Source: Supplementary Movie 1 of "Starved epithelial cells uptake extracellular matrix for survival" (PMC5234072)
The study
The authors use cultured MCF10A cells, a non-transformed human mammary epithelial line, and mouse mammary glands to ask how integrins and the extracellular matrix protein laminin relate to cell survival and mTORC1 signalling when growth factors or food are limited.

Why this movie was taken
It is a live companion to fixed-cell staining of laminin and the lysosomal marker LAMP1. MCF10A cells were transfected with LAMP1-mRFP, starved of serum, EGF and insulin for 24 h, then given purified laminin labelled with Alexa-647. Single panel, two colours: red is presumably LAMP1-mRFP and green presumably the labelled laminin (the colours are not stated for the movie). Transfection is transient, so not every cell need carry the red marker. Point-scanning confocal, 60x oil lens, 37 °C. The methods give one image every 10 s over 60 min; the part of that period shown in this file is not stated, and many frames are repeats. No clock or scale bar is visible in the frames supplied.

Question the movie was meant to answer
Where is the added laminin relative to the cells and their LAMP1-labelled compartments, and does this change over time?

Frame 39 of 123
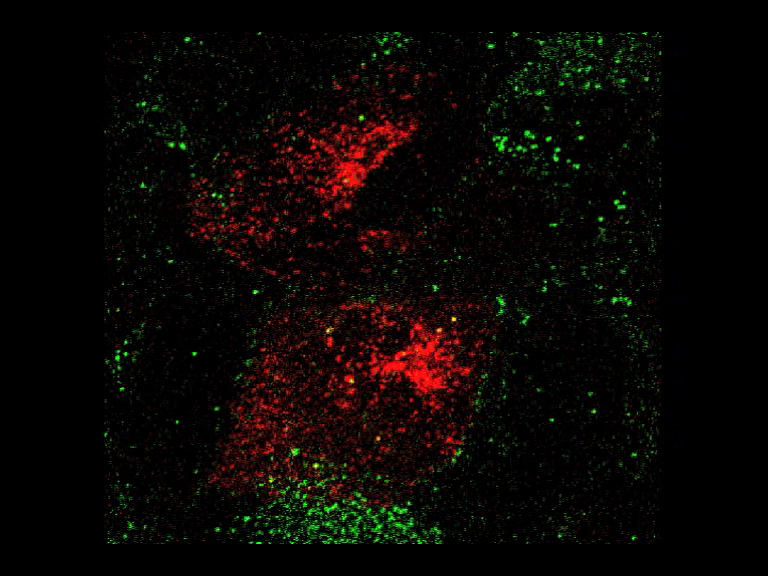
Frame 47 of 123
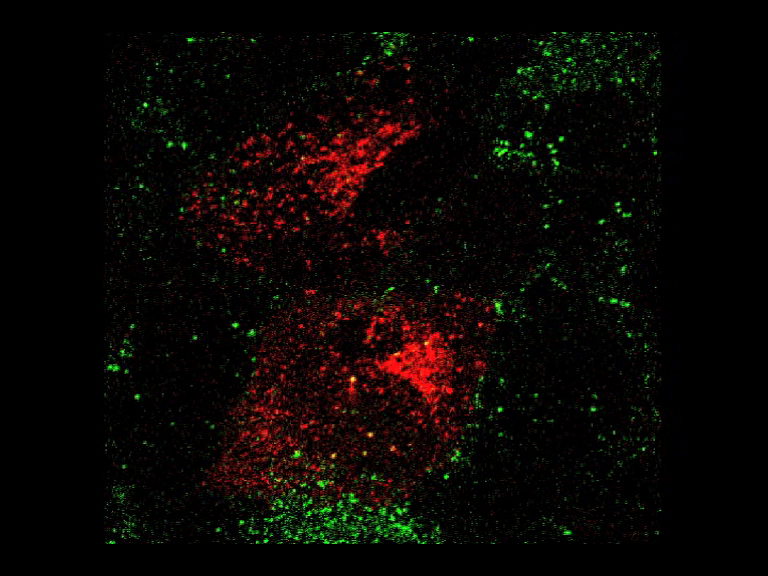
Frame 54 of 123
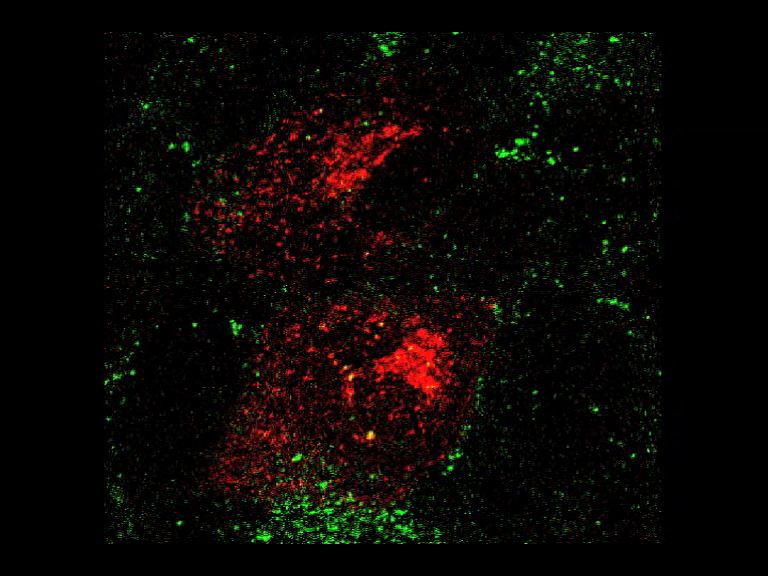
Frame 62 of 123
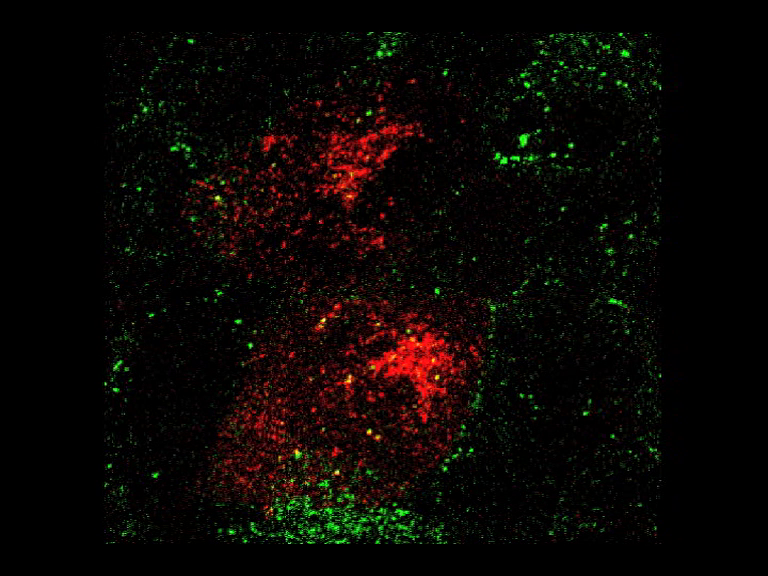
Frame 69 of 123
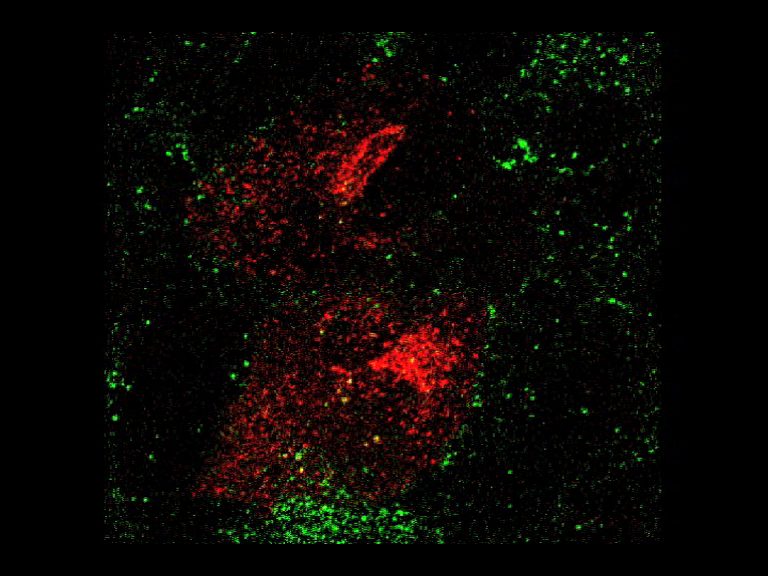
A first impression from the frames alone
One LAMP1 compartment appears to keep laminin while nearly all others turn over. Seen: a compact double-positive spot recurs in each distinct image from frame 39 to 99 and keeps its distance from the cluster while both shift with the cell. Most other overlaps last one or two images. By frame 107 it has left, and a changing group lies nearby. Inference: moving with the cell makes a substrate-held spot or chance crossing unlikely, so this may be a slowly degrading or anchored late endosome or lysosome among faster-exchanging ones. The background does not predict such different residence times. Images are sparse, so identity is inferred, and successive compartments could occupy one favoured site.

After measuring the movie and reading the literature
One laminin-loaded lysosome seems to stay put
In one starved breast epithelial cell taking up labelled laminin, one laminin spot carrying a lysosome marker was found at the same place in the moving cell in nine images in a row, while no other such spot in that cell or the neighbouring marked cell could be followed for more than two to five.

This concerns one spot, in one of two LAMP1-mRFP cells, in the paper's only movie. The tests that would settle it (depth, full-rate tracking, a degradation reporter) cannot be run on this file, and the same measurement in the second marked cell found nothing like it: none of 62-67 double-positive tracks passed three images.

The observation itself stands. Starved MCF10A cells are taking up labelled laminin. After removing repeats the file has 17 different images, and the spot left of the juxtanuclear lysosome cluster is in nine consecutive ones. It keeps its distance from the cluster to about 2 px while both move about 12 px left; laminin spots near the edges do not share that leftward shift. It is bright in laminin and stands out in LAMP1 in every image, and laminin does not bleed into red. Of 131 double-positive tracks in the cell it alone reaches nine; the next reaches three, or five with looser linking. Randomly displaced images never give nine. Track shortening by the red threshold does not explain this, and a test without linking agrees, nine against four.

The best reading is one laminin-loaded late endosome or lysosome confined relative to the cell body. This is inferred. The lysosome pattern is almost wholly rearranged between images, and the same place is also occupied in three earlier images and the last. Shuffling the image order gives a run of nine with p = 0.003 on a strict count of occupied images, but 0.05-0.15 on looser counts, so a docking site used by successive organelles remains open. Surface laminin also remains possible: laminin spots with little LAMP1 last as long or longer over or beside this cell. After frame 99 a similar spot appears 17 px away, so the object may have jumped rather than lost cargo.

'Turnover' of the others, slow degradation and anchoring are untested. A moving lysosome that keeps its laminin would look the same here, the label follows dye rather than intact laminin, and nine images could be just over a minute or about half an hour.

The source paper says only that laminin is rapidly internalized into lysosomes; no figure or supplement page opened follows single spots. Static LAMP1 organelles among mobile ones are documented, nearest in PMC8316374. What is left as new is one example carrying laminin, so the score is low.

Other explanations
1. Favoured site visited by successive compartments (about 30%). For: occupied in 9, 17, 32 and 122 too; order shuffle p 0.05-0.15 at 12-13 occupied images; spots gather 15-20 px to the left from 107. Against: p 0.003 under the tighter 10-image count; no other site in the cell runs beyond 4.

2. Laminin on the cell surface, carried with the cell over a LAMP1-rich zone (about 15-20%, overlapping with 1). For: laminin spots with low LAMP1 last 9-14 images over or beside this cell, e.g. (296,451) to (289,461) for 14; no depth data. Against: those have red mostly 10-60, this one 91-125 in all nine images.

3. Chance crossings or noise (<1%): shuffle null.

4. Repeated frames (excluded): a check.

5. Stage drift or substrate-held spot (<3%): a check.

6. Bleed-through (<2%): a check.

7. Short real time: 17 consecutive 10 s frames would make nine images 80 s, and unremarkable; a spread over 60 min would make it about 30 min. Near-decorrelated red structure suggests gaps well over 10 s but does not fix the scale.

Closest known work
NEAREST: PMC8316374 (opened passages). SNX19 tethers endolysosomes to the ER; LAMP1-RFP endolysosomes are confined (including static), free or directed, and SNX19-positive ones are mostly static. Same: a static LAMP1 organelle among mobile ones. Differs: U-2 OS cells, second-scale sampling, no laminin. Left as new: only that one such confined LAMP1 spot here carries endocytosed laminin.

PMC3908945 (opened passages): lysosomes alternate diffusive and active motion; larger ones diffuse less. Differs: short tracks, no matrix cargo.

PMC9512794 (opened passages): about 30% of macrophage phagosomes move only slowly, and acidification and fusion rates correlate with motility. Differs: bead phagosomes; degradation-linked kinetics measured, as they are not here.

PMC3200357 (opened passages): LAMP1 and Rab7/LAMP1 vesicles are terminal for dextran. Differs: population co-localization, fluid-phase cargo.

PMC10791009 (opened passages): ECM uptake and lysosomal degradation in breast cancer cells; no single-compartment residence time in the passages read.

PMC5234072 (source, opened): laminin reaches LAMP1 compartments; nothing found on individual residence.

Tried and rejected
Repeated frames as false persistence: rejected. Stage drift: rejected. Chance linking: rejected by displacement nulls at eight settings. Bleed-through: rejected. Red-threshold drop-out shortening the other tracks: rejected. Favoured site: tested by image-order shuffle, not rejected (p 0.003 to 0.15 by occupancy count). Repeat in the upper cell: none found. Second recurrent site at cluster offset about (-45, +73): wanders up to about 35 px and breaks into runs of 3-4. Steady intensity as proof of identity: rejected as weak. A first whole-field linking script returned no output, replaced by a check. Real residence time: could not be fixed.

